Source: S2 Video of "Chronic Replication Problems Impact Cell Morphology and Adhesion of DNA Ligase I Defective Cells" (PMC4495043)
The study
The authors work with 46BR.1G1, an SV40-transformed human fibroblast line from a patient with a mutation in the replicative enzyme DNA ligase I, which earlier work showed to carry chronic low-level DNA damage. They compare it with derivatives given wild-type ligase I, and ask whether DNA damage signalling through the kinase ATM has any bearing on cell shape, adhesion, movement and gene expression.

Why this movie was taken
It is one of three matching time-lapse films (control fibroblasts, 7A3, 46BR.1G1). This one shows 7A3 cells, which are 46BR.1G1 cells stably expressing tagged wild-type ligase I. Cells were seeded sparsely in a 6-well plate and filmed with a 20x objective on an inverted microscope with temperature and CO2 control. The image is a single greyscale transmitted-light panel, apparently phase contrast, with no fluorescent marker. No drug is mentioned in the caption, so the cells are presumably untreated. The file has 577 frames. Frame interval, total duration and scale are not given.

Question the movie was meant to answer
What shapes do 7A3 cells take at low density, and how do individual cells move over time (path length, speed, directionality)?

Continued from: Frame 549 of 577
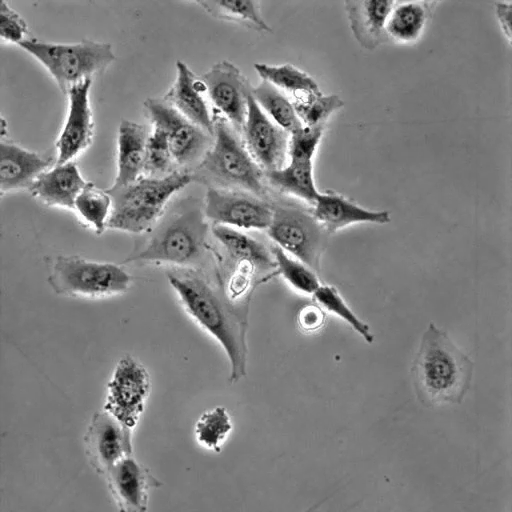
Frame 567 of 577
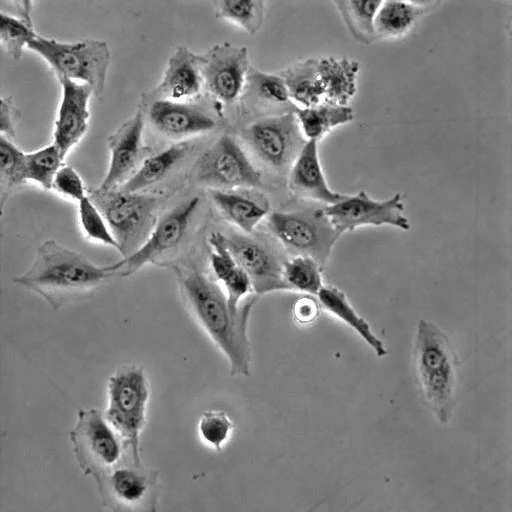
The cells are still mixing division with migration, and one mitosis here ends an exceptionally long interphase. The compact cell between the left chain and the cluster is one of the first daughter pair, born near frame 35. It rounds and cleaves within a few frames, as most cells here do, and its daughters stretch into two spindles along one line, still touching at a narrow junction. Some 520 frames separate its divisions, against about 225 to 335 for other tracked cells, and its slowly spreading sister has not divided at all. An extended G1 or quiescent state shared by the pair would explain this, but the cause is not visible. The sphere at the cluster's lower edge stays round and undivided throughout, so prolonged arrest or death now looks more likely than ordinary mitosis.

The former teardrop cell loses its halo and settles as two dark, ragged bodies between its neighbours, so division is probable. The isolated spiny cell alternates between granular and smooth without spreading, consistent with unstable cortical contraction.

At the cluster's left, granular cells smooth into elongated shapes, while a polygonal neighbour narrows to a spindle whose process reaches the spreading loner. The upper right-hand cell pushes a blebbed, ruffled sheet into open space, and the lower-right polygon becomes a spindle again with little net travel.

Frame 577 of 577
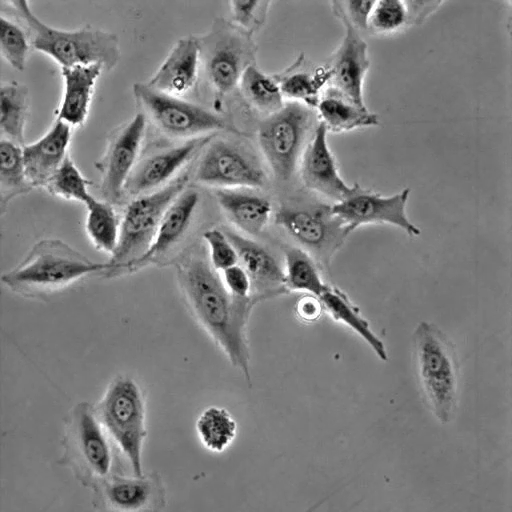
Late division and adhesion recovery still run side by side as the film ends. The former teardrop cell's dark, ragged material smooths into two compact bodies with a sharp constriction between them, which makes its division convincing. The sphere at the cluster's edge stays undivided, still fitting arrest or death, while the isolated cell turns abruptly from smooth to densely blebbed without spreading, so its viability remains doubtful.

The ruffled upper right-hand sheet settles quickly, revealing a nucleated cell that lengthens to touch the cell above; probably its protrusions have gained firmer adhesion. The lower-left cells also smooth and elongate. By contrast, one left-chain cell suddenly shortens and roughens at the end, as expected if contraction outpaces adhesion, though mitotic entry is possible. The paired spindles shorten but stay in contact.

Across the film, these 7A3 cells switch repeatedly between spindle, polygonal and compact shapes, with migration often reversed or interrupted by mitosis. Any effect of ligase I needs the matching films and measured tracks.

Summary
Fibroblasts move by coupling actin protrusion to adhesion and myosin contraction, and mitosis periodically dismantles that machinery. Here 7A3 cells repeatedly extended and withdrew processes, so bodies often reversed or stayed near their start while outlines changed (frames 1–147). The first division came at frame 35. A burst followed around frames 205–259, then divisions around 350–395, and another wave at 463–531. Many cells in that last wave trace back to the first burst, about 225–335 frames earlier, so the waves mark successive cell cycles of related cells. Cells withdrew sheets, rounded on retraction fibres, cleaved and respread. The first daughter pair stayed compact longest: one divided again only at 555, the other never. Contacts sometimes preceded retraction, but others persisted. Cell cover rose from about 10% to nearly 40% of the field, because divisions added cells that did not disperse far, with some entry from outside. One sphere stayed undivided from about frame 475 to the end, and an isolated cell, a daughter of the early bridging cell, finished densely blebbed and unspread. No molecular signal is labelled, so actin, myosin and adhesion roles are inferred. Times are frame numbers; the interval is unknown.

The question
Partly answered. Shape is clear: 7A3 cells have no single form, but switch between spindles, triangles, broad polygons and compact granular bodies (frames 1, 265, 399, 577). Movement can be sketched from six stretches of isolated cells: they covered about 0.2–0.4 cell diameters per 24 frames, and net displacement was 0.33–0.54 of the path in five. It was 0.81 while the small left loner, having reached the field edge by 75 and sprung inward, returned there (85–131). These tracks follow outline centres, so shape change adds to them. True speed needs the scale and frame interval, and crowding makes late frames a poor test of low-density behaviour. In the single matching fields, control fibroblasts shift faster: outlines overlap about 0.4 after 24 frames, against about 0.7 in both 7A3 and 46BR.1G1. Crowding inflates that overlap, and one field each cannot settle an effect of ligase I.

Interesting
1. Daughters often respread along the mother's old arms and retraction fibres (frames 265, 359, 497), as reported in other cells [PMC7614879]. Moderately sure; one daughter later turned away (479). Test by imaging integrin and actin, and cutting fibres by laser before cleavage.

2. Mitosis usually takes few frames but sometimes goes wrong. The left loner stayed round from 365, blebbed at 399, pinched at 407 and resolved into two nucleated cells only by about 455. The top right-hand cell split into three lobes (355). The bridging cell's far daughter formed two bodies at 496 that came back together by 503. One column-cell daughter divided at 483 while its sister stayed round from 475 on. Checkpoint delay, residual replication damage or SV40 transformation could each contribute; the variation is certain, the cause is not. Test with H2B, centrosome and 53BP1 reporters, a viability dye, and checkpoint or ATM inhibitors, against the same counts in 46BR.1G1.

3. Slow respreading and a long cell cycle go together in the first daughter pair: compact and granular for hundreds of frames, one dividing after about 520 frames and the other not at all. Sisters also share fates in a colon cancer line [PMC6299096], so a state inherited from the mother is possible. Compactness alone is reversible (291–337) and also appears in the 46BR.1G1 film, so it is not specific to these cells. Fairly sure of the timing, unsure of the link. Test with a cell-cycle reporter, p21 and 53BP1 in tracked sisters, and mild ROCK inhibition or added fibronectin.

